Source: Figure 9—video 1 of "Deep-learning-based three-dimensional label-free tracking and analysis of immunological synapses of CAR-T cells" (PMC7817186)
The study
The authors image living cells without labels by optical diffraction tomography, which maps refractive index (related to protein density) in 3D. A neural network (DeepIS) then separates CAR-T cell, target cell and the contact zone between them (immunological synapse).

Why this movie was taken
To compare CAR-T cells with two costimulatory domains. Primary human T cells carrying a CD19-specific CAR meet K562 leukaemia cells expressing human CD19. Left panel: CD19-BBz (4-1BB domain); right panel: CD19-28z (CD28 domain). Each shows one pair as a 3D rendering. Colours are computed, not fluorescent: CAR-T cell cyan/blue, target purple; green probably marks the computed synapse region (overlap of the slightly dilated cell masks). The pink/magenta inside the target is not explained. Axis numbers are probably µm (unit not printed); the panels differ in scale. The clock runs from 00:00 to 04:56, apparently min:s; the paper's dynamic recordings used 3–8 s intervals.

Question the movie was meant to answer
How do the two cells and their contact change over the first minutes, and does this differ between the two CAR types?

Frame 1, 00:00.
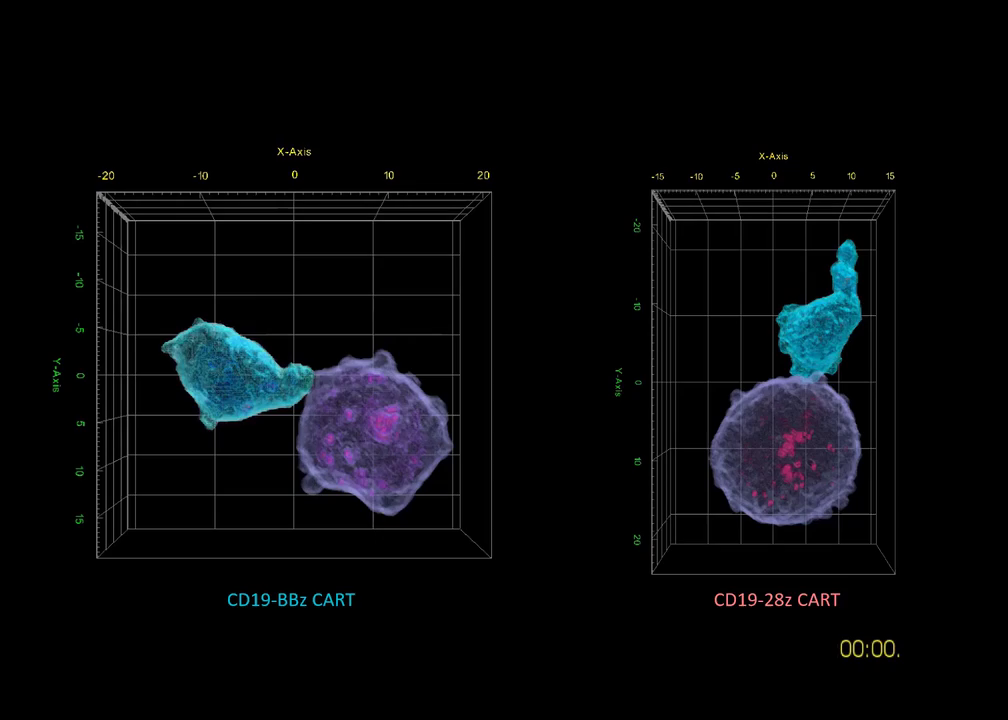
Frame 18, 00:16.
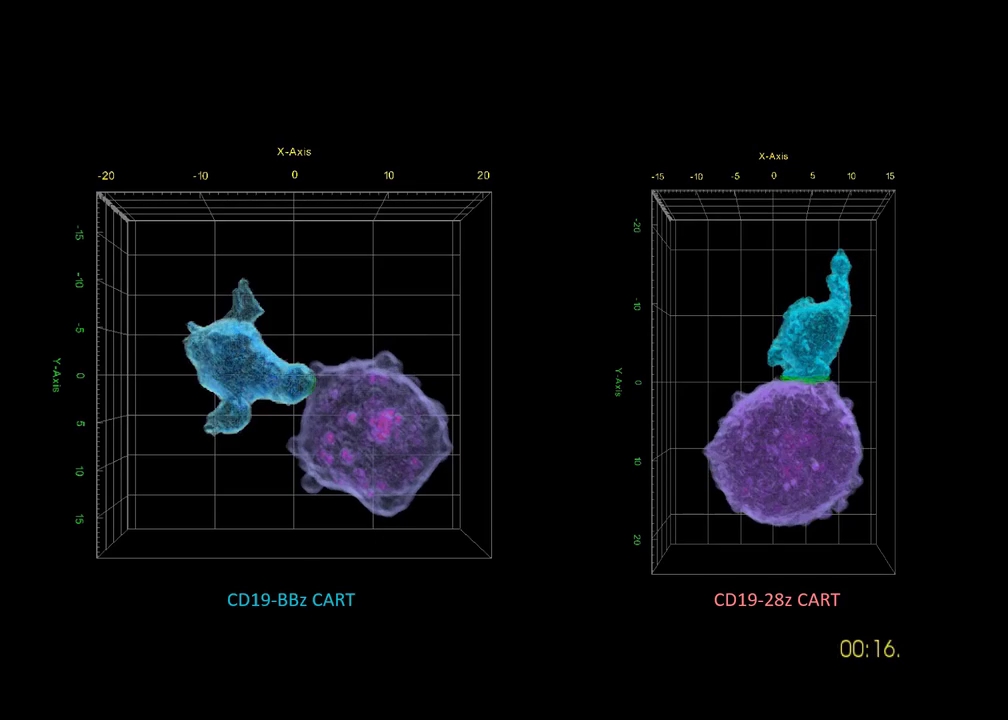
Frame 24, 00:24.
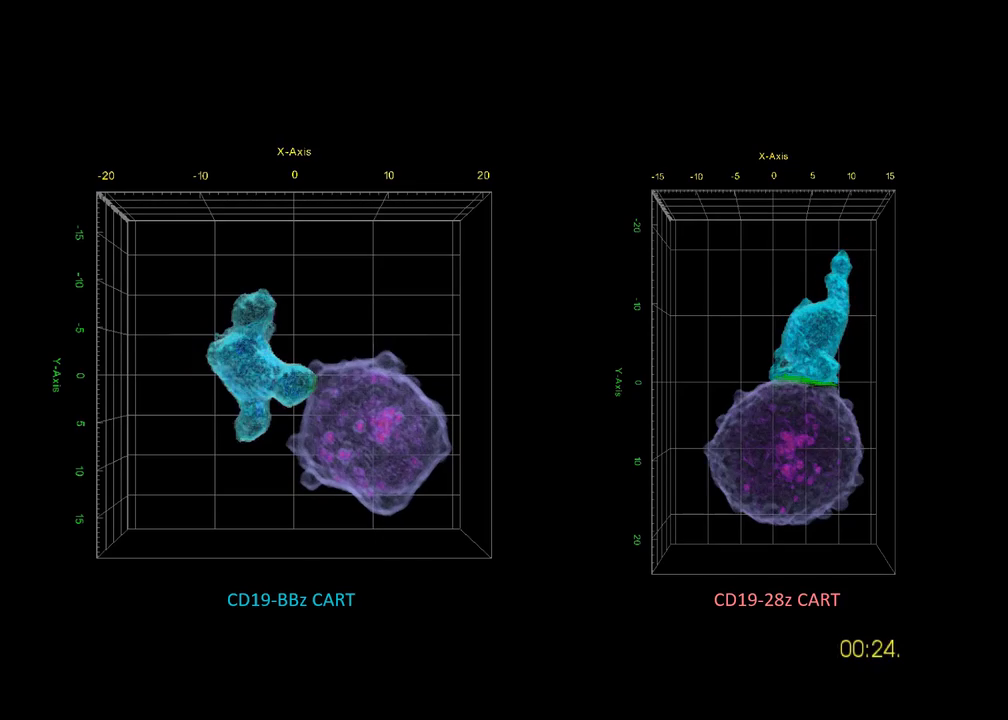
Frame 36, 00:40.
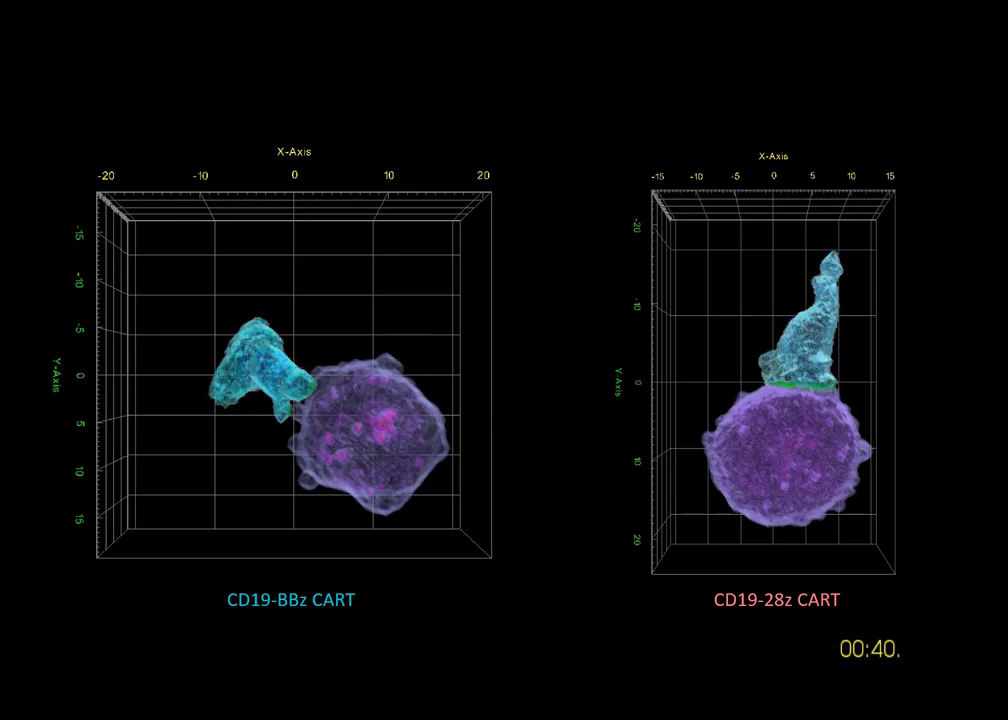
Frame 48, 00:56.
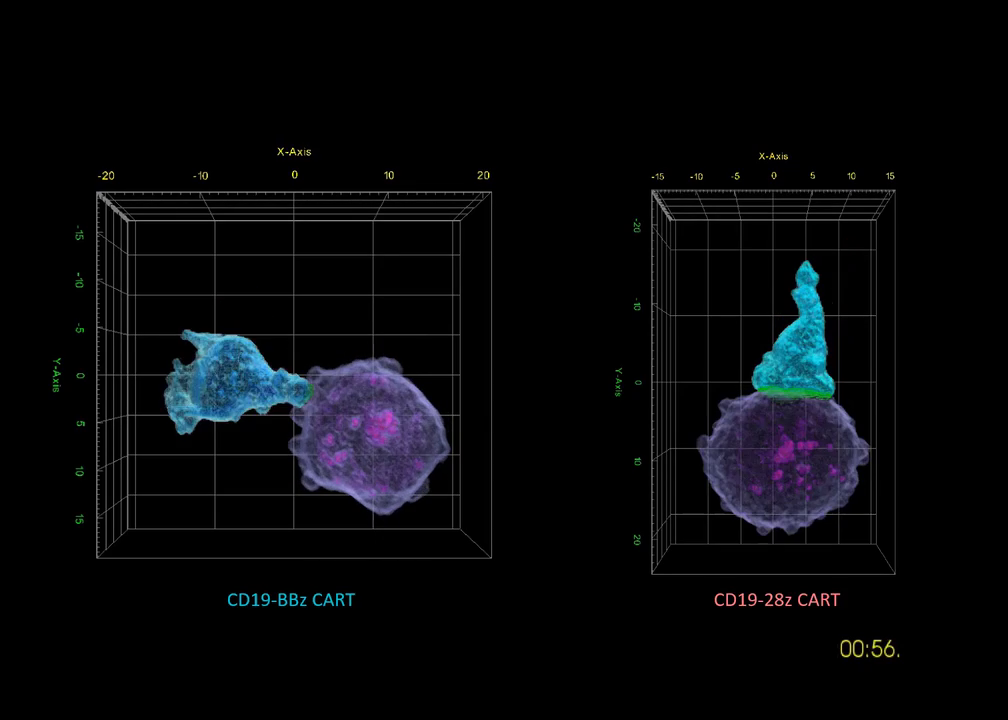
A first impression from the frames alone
The BBz cell may be attached by its uropod, with its leading edge facing away from the target. The notes call the free end the rear, but its form suggests a front. In the frames, the target-bound end is a narrow neck with a blunt knob. The free end is broad, fan-shaped and ruffled or fingered (about 0:56-2:16) and carries most of the shape change. This resembles a hand-mirror T cell held by its tail while its lamellipodium keeps working. The 28z cell is the other way round: its body end touches and spreads while a thin knobbly process trails. In migrating T cells generally, the leading edge is more antigen-sensitive than the uropod. The slow BBz spreading and fast 28z spreading could therefore come from which pole touched first, not from the costimulatory domain. The polarity is inferred from shape, and no polarity marker is imaged.

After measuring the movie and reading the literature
One CAR-T cell may attach tail-first
In one of the two cell pairs shown, the CAR-T cell stays attached to its target by its narrow end for over two minutes while its broad changing end faces away; this looks like tail-first attachment, but no marker or earlier track proves which end is the tail, and one cell cannot show that this is why its contact grew slowly.

Two tests that would decide this cannot be run: the movie starts at contact, so the crawling direction is unknown, and no polarity marker was imaged. What follows is about one BBz cell and one 28z cell.

A crawling T cell has a broad ruffling front and a narrow knob behind, the uropod. The first reader proposed that the BBz cell holds its target by the uropod. The shape claim is right: over 136 s the target-side end is narrower than the free end at 18 of 18 time points, and in 28z at 0 of 18. A distinct knob lasts to about 96 s. Most shape change in that time is away from the target, 12.5 against 3.8 µm² per 8 s, but the bias weakens after 96 s and the fractional score cannot tell front from tail. The 28z contact is 7 µm wide by 32 s; the BBz contact needs 200 s to reach 5 µm.

The paper's other movies speak on both sides. In 3 of 3 cells with a clear trailing knob (28z, Figure 8 videos 2 and 3), the opposite end is on the target and the contact spreads in roughly 30-60 s. But both Figure 7 pairs touch by a narrow part and are wide at the next time point, the video 3 cell passes through a narrow neck, and the video 2 cell first touches with a thin front pseudopod. A narrow contact is therefore neither proof of a uropod nor always slow. Only its persistence is unusual, in 1 cell.

Later the BBz free end shrinks from 9.0 to 4.4 µm (120-208 s). I cannot claim that this releases spreading: the contact chord widened before it (1.7 to 4.4 µm, 104-144 s) and was flat from 152 to 208 s. The paper's one slow BBz curve, probably this cell, does rise then, perhaps in depth, which this view hides.

On the CAR comparison the first reader's caution is sound. The authors report no significant kinetic difference, and four of five BBz curves rise far faster than this one. Two of those four rise somewhat less steeply than 28z by eye, so with 5 and 3 cells a small domain effect is not excluded.

Pole-dependent antigen sensitivity has long been known for T cells, and killer T cells normally arrive front-first. What is left as new is one candidate CAR-T case. I put uropod attachment at about 50%; its being the cause of slow spreading is untested. The deciding experiment is to film approaches with a uropod marker and compare spreading by first-contact pole within one CAR type.

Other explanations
1. Front pseudopod contact that was slow to trigger (about 28%). For: Figure 8 videos 2 and 3 and both Figure 7 pairs show narrow front-like contacts or necks. Against: those widen within tens of seconds; this one stays narrow at 18/18 points over 136 s.

2. Weakly polarised, multi-lobed cell with poor CAR, adhesion or antigen at the touch site (about 14%). For: lobes and compact shape at 16-40 s; widely varying areas in Figure 8 supplement 1. Against: 18/18 consistent asymmetry.

3. Costimulatory domain contributes (about 7%; could also act together with pole). For: in Figure 9 supplement 2, besides the one very slow curve, two more BBz curves rise less steeply than the three 28z curves early on, by eye. Against: two of five BBz curves rise as fast as 28z, four of five rise far faster than this cell, and the authors report no significant kinetic difference; n is 5 and 3.

4. Rendering, viewing or mask error (about 1%). The asymmetry persists while the cell swings through ~70 degrees in 0-136 s; depth is not visible.

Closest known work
Nearest: PMC2276041 (opened), review citing Negulescu 1996: hand-mirror T cells, broad dynamic front and narrow uropod; front about four-fold more sensitive for TCR calcium on B-cell contact. Same: pole-dependent response. Differs: TCR not CAR, calcium not spreading. Left as new: only one candidate example of a CAR-T cell attached by its narrow end.

PMC4448150 (opened): killer T cells approach with leading-edge projections; the uropod gradually retracts. Same as 28z; no tail-first case in the passages read.

PMC4312978 (opened): review; centrosome sits in the uropod of migrating T cells and moves to the synapse. Background.

PMC11721525 (opened; searched words not found, abstract): CD28 CAR synapses brief, 4-1BB lengthy; pole of contact not treated in the words searched.

PMC2965768 (not opened; abstract): HIV-infected T cells preferentially contact targets by Gag-containing uropods; viral rather than antigen-driven.

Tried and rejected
Fractional pole-activity score: rejected, it marks the thin 28z tail as active. Raw frame differences: replaced, they include swinging. Green-pixel total as area: not used, the zone is edge-on and blends with the target. My earlier statement that contact spread only as the free end collapsed: withdrawn, because the chord grew beforehand and was flat during the collapse. Correlation of free-end width with the published curve (-0.63): not used, both trend with time. Figure 7 right-hand chord after about frame 55: unreliable, face-on view. Pre-contact direction: not available. I did not quantify crawling direction in Figure 8 video 2; its knob is called trailing from the images. Literature search covered only openly licensed papers by title and abstract.

